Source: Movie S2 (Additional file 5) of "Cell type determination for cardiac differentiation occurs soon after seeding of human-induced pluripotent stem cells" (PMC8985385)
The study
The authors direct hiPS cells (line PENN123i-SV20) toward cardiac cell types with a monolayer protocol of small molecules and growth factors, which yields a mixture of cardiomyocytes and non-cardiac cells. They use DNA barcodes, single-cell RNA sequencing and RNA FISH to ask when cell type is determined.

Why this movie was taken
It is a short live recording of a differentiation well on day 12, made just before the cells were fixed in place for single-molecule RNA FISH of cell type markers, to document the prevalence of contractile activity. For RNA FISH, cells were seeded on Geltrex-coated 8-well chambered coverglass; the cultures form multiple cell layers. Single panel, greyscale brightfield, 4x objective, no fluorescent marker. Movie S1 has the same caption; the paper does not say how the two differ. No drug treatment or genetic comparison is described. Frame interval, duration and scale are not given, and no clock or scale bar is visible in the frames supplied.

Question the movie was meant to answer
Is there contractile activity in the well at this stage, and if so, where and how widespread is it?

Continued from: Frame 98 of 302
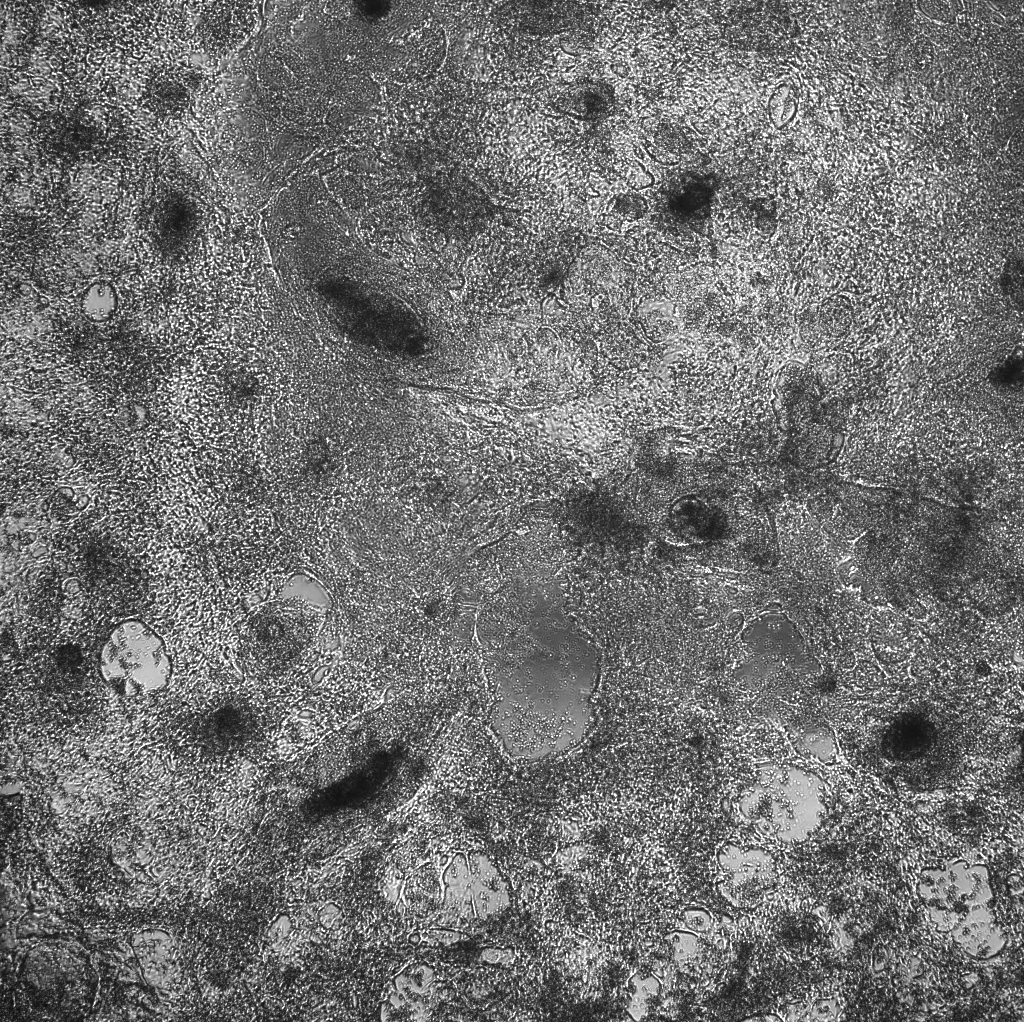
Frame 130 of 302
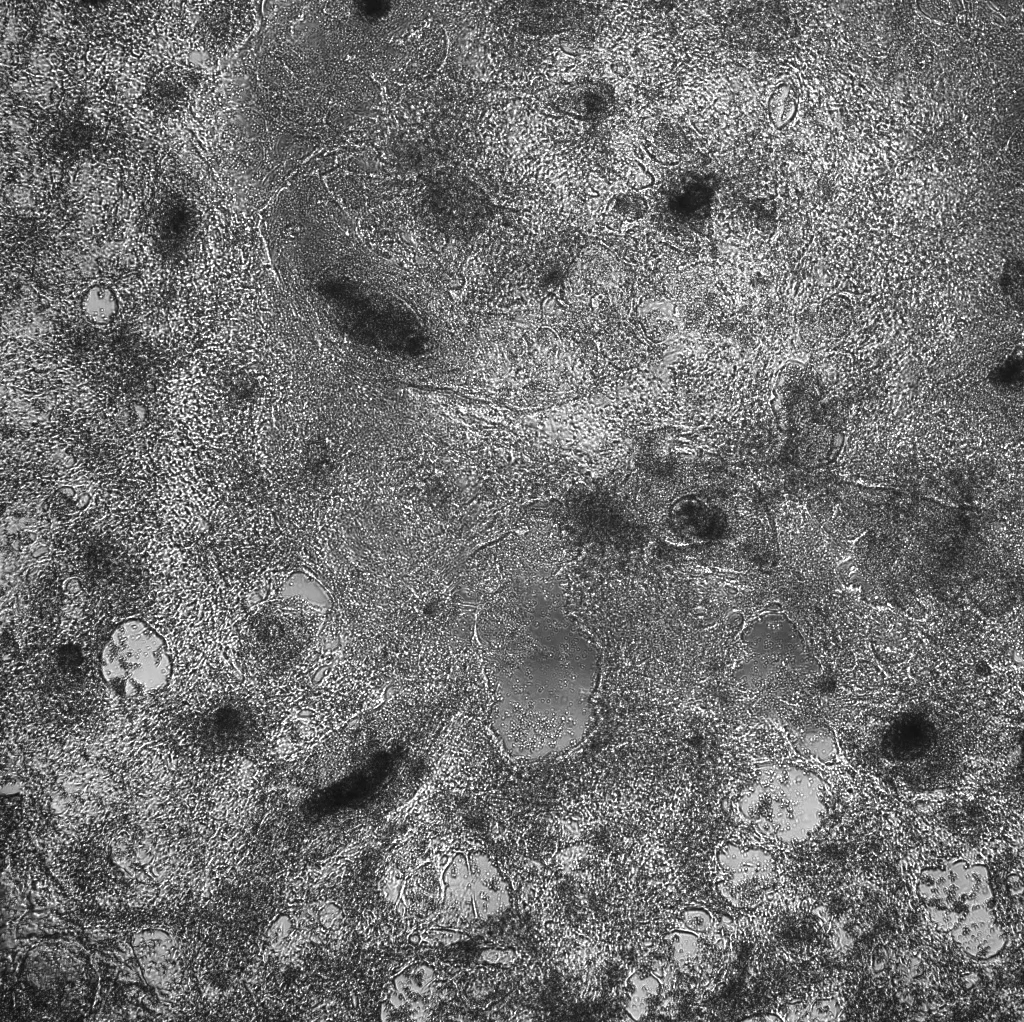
The culture rests for most of this interval and then begins another beat from the upper left. Nothing moves beyond noise until about frame 125. The upper-left corner and then the left side move within the last few frames: the rounded aggregate is pulled toward the lower part of the field by about a tenth of its width, the oval gap shifts with it and slightly inward, and the tissue just below the gap darkens as it gathers. The elongated mass is again tugged a little toward the left. The upper-right tissue is just starting to move, while the far-right pucker is still open.

A long pause followed by an abrupt onset fits slow pacemaker depolarisation reaching threshold and then calcium release in coupled cardiomyocytes. This onset comes about 65 frames after the previous one and begins in the same corner, so a repeating pacemaker at or beyond that edge of the field becomes likely.

About a third of the field is already clearly displaced. The movement has the same direction and size as in the last beat, which points to the same cells pulling again.

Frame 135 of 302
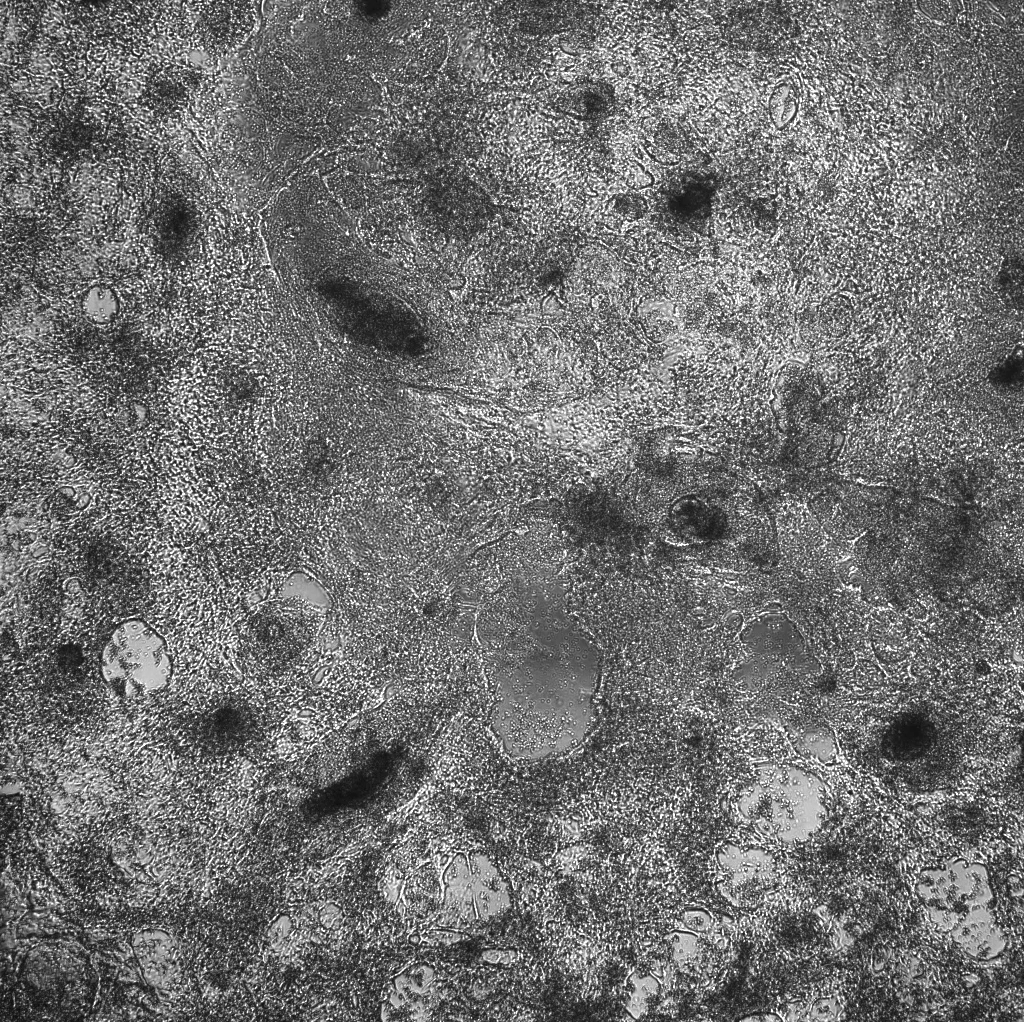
The contraction that began on the left now crosses to the far right. The centre and the lower-right tissue move first, carrying the round, dark aggregate and the gap beside it, and then the loosened pucker draws back toward a darker, star-shaped centre, with the strand running into it ending closer to that centre. On the left, the rounded aggregate and oval gap hold their shifted positions. By the end almost two-thirds of the field is displaced at once.

The order and the delay of about five frames between left and far right match the previous beat. That repetition fits excitation spreading from a common source through gap-junction-coupled cells, and argues against two independent pacemakers, which would be expected to drift relative to each other. Non-cardiac cells between cardiomyocytes could slow the spread: fibroblasts placed between cardiomyocytes reduce signal velocity in small networks [PMC3123623]. A mechanical trigger, each region firing when its neighbour stretches it, remains possible.

The central opening and lower elongated mass again move little, so drift cannot explain this.

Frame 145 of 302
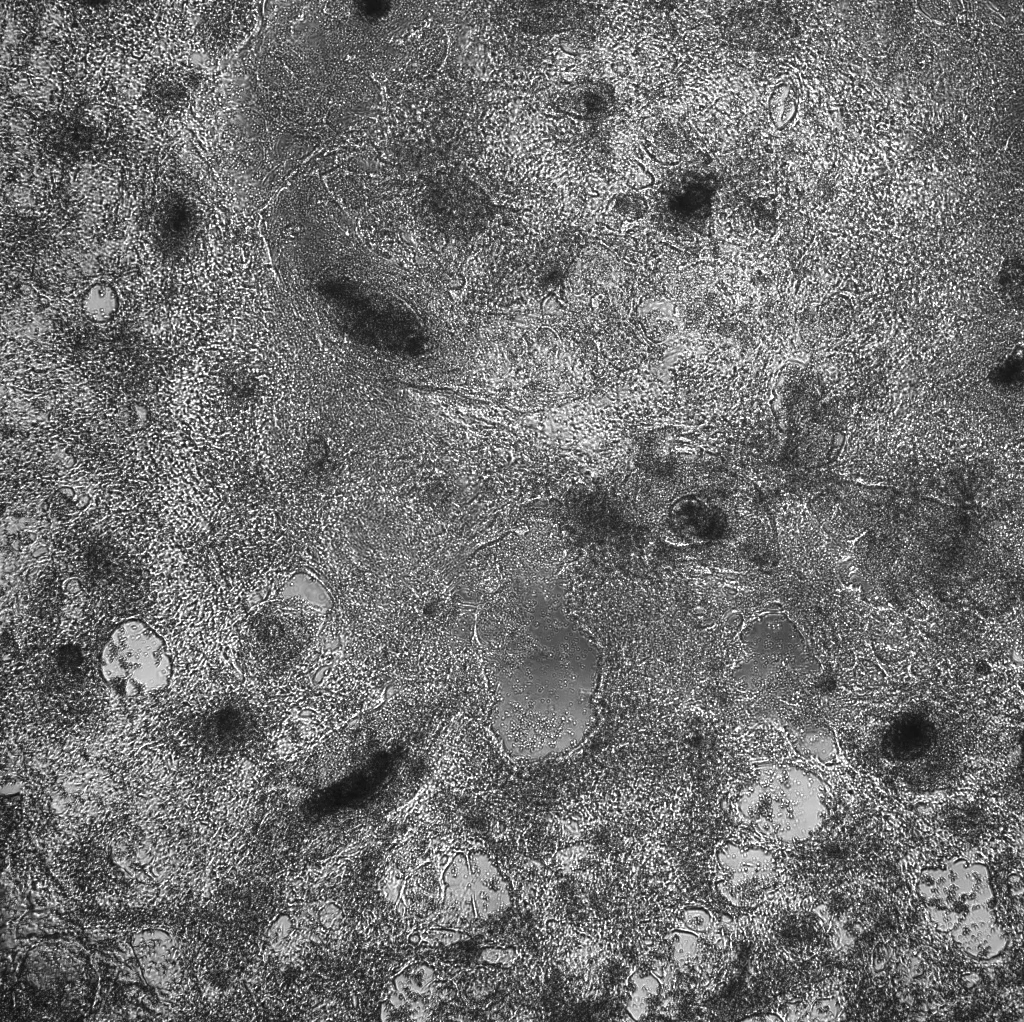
The left side passes from contraction into relaxation, while the right side stays shortened. The oval gap and the rounded aggregate first take a further small step toward the middle of the sheet, as the upper-left corner lets go, and then slide back outward and upward. By the end the aggregate has lost more than half of its displacement.

As in the previous beat, the small patch below the elongated mass is carried toward the middle, past its resting place, and changes from a dark smear to a sharp ring. Its movement runs opposite to the recoil on the left, so the ring again appears when the left has slackened and tissue farther right still pulls. Stretch and passage through focus explain it better than a late, separate contraction.

The far-right pucker and the lower-right tissue keep their gathered form. The sheet is therefore relaxing unevenly, with the region activated first releasing first. This staggered release fits cells that share a trigger but differ in how long they stay active or in the load they bear.

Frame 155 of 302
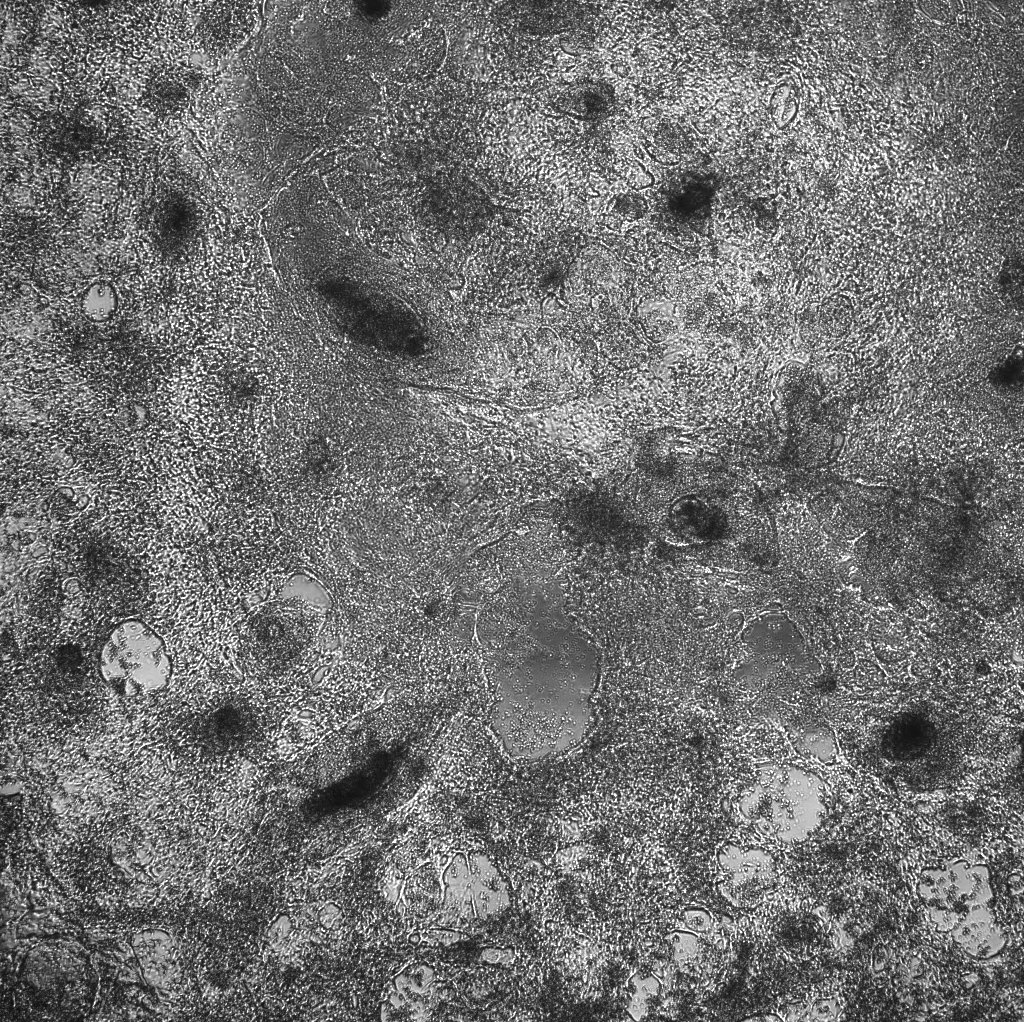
The left side completes its relaxation, the centre and lower right follow, and the upper and far right stay shortened. The rounded aggregate and oval gap settle back at their resting places. The patch below the elongated mass returns from its shift toward the middle, and its ring softens to a dark smear, as expected once the tissue pulling it lets go. The central tissue and the round, dark aggregate in the lower right lose most of their displacement too.

The far-right pucker keeps its dark centre, and its strand ends in the same place. Because the left and centre release while the right still holds, a tug from the far right cannot account for their motion.

The front of relaxation moves from left to right, as in the previous beat, and again more slowly than the front of contraction did. Tissue activated last stays shortened longest. Longer action potentials, slower calcium reuptake or a different mechanical load on the right could each cause this, and motion alone does not separate them.

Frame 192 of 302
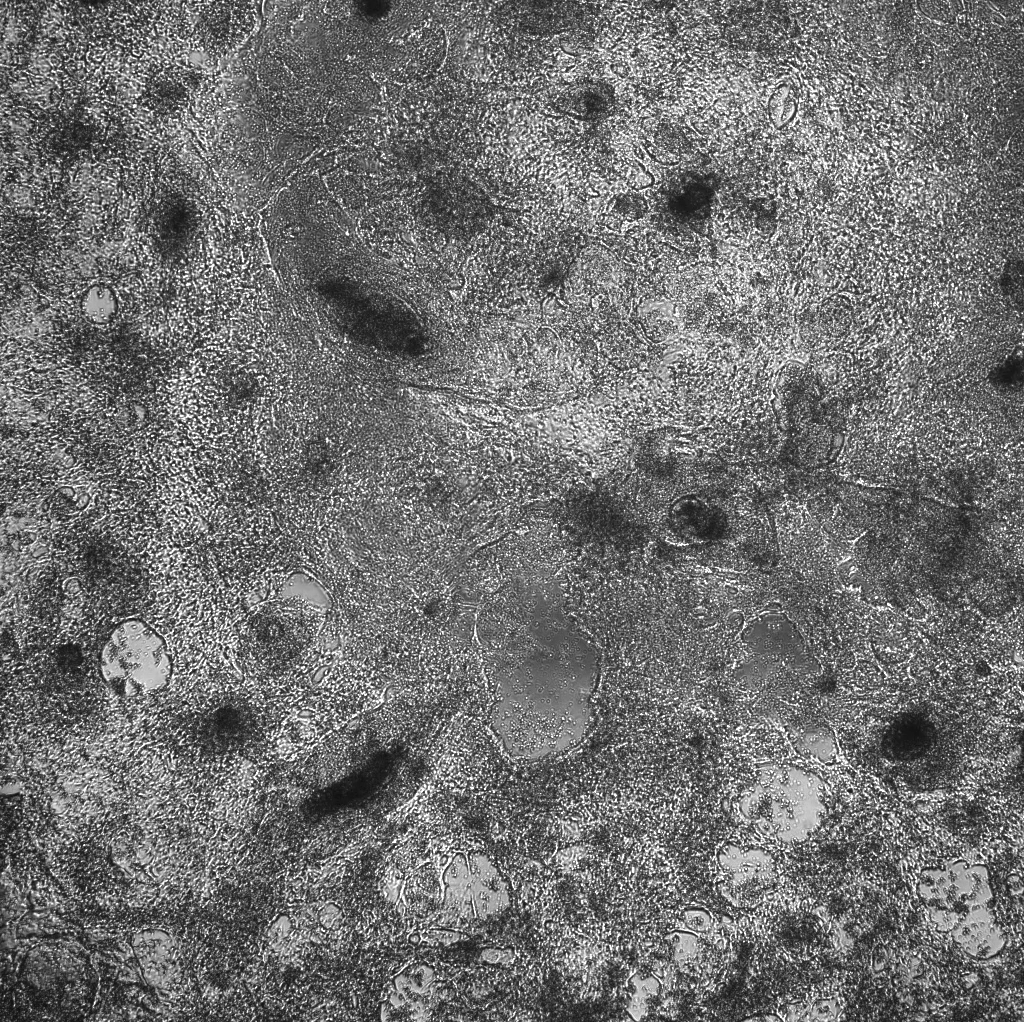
The right side relaxes, the whole sheet rests, and a new beat starts from the left. The upper-right tissue and then the far-right pucker let go near frames 159 to 161; the pucker softens and its strand extends farther outward. The sheet then stays still for about 25 frames. In the last two or three frames the upper-left corner and left side contract: the rounded aggregate and oval gap are pulled toward the lower part of the field, the tissue below the gap darkens, and the elongated mass is tugged slightly toward the left.

The far right is open and at rest at this moment, so it cannot be causing the left-side shift.

This onset comes about 63 frames after the last, which itself came about 65 frames after the one before. Such regular but not identical intervals are expected of pacemaker-driven cardiomyocytes, in which each beat waits for spontaneous depolarisation to reach threshold. Irregular stromal pulling would not return so punctually, nor start at the same corner each time.

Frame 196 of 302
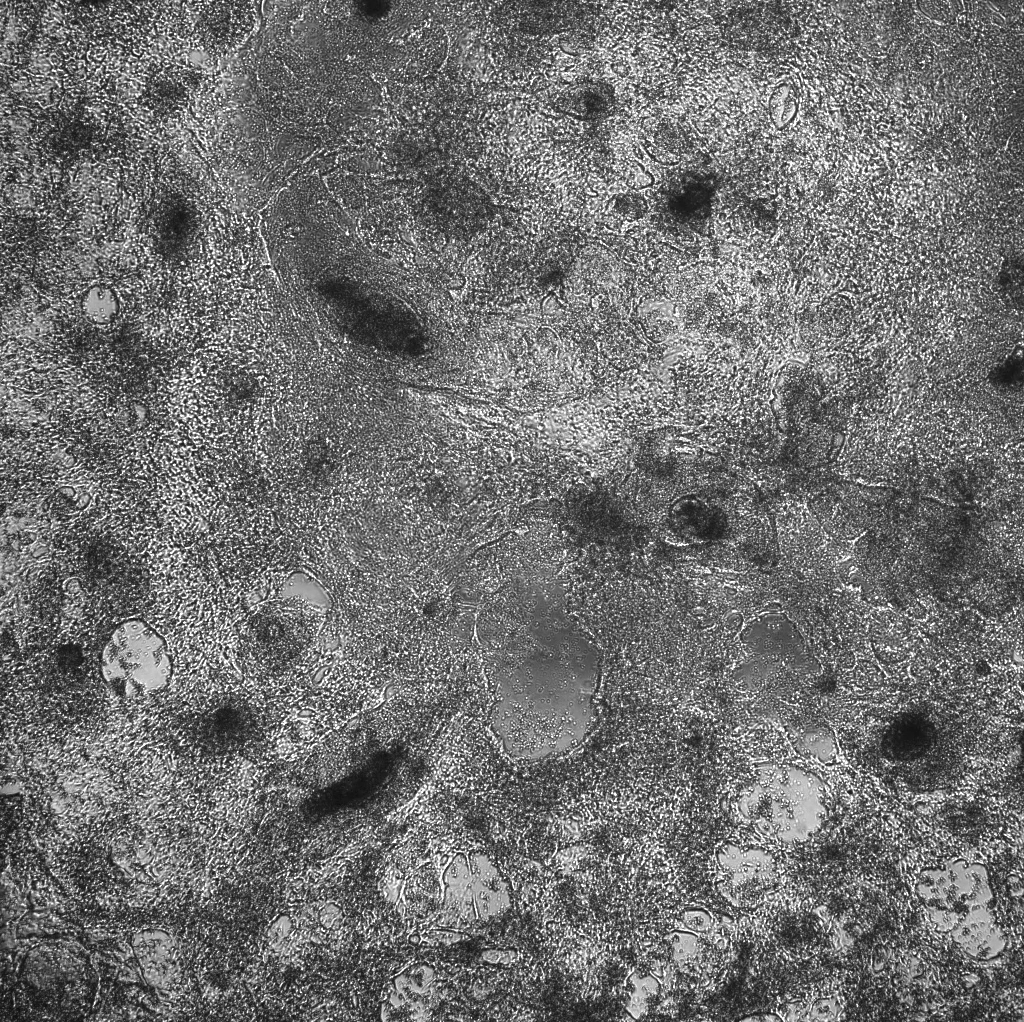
The contraction sweeps across the centre and reaches the far right within these four frames. The central and upper-right tissue shorten first, the lower right follows with its round, dark aggregate and nearby gap, and the loosened pucker on the far right is half drawn in by the end, its centre darkening and the strand running into it ending closer to that centre. On the left, the rounded aggregate completes its shift and the oval gap moves inward. About 60% of the field is now displaced.

The left has preceded the far right by about five frames in three successive beats. A lead this constant fits one source at or beyond the upper-left edge, with delayed spread through gap-junction-coupled cells. A mechanical trigger or a distant pacemaker with unequal paths is also possible.

Not every moving region need contain cardiomyocytes, since contracting cells drag their neighbours. The central opening and lower elongated mass scarcely move, so contractile or well-attached tissue is not uniform.

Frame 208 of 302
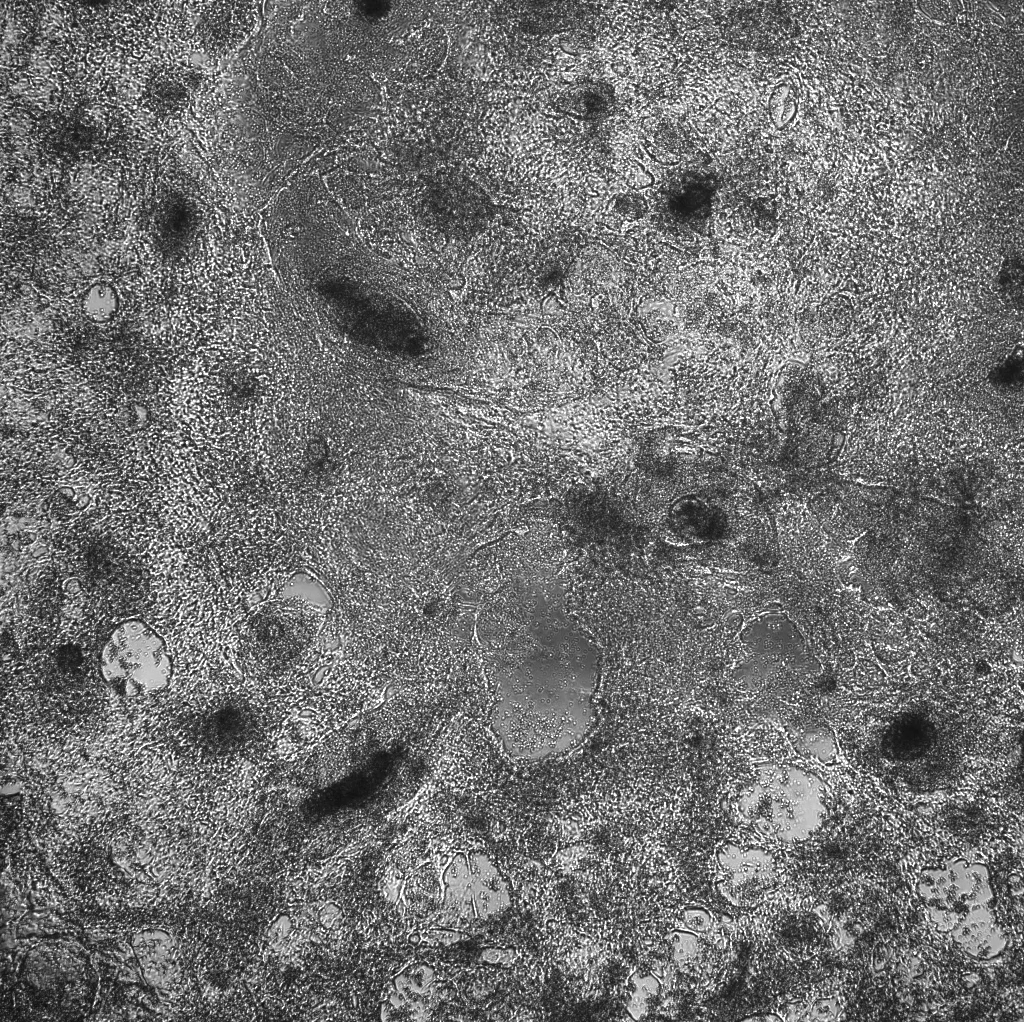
The sheet holds its contraction, and then the left side begins to relax while the right stays shortened. The far-right pucker finishes drawing in during the first half of the interval. On the left, the oval gap and rounded aggregate take a last small step inward as the upper-left corner lets go, and then slide back outward and away from the lower part of the field.

During this recoil the small patch below the elongated mass moves the opposite way, toward the middle of the sheet, and sharpens from a dark smear into a distinct ring. The same pairing of left-side recoil, inward movement and ring formation occurred near frames 82 and 145, so it is a fixed stage of the beat, recurring every 63 frames or so. It marks the moment when slackening tissue is stretched by neighbours that are still pulling, although focus adds to the ring's sharpness.

Such stretching matters biologically because force spent on lengthening relaxed neighbours shortens the sheet less. Comparable interactions between cells of unequal strength, modelled on stiff surfaces, also give multiphasic motion [PMC9299844].

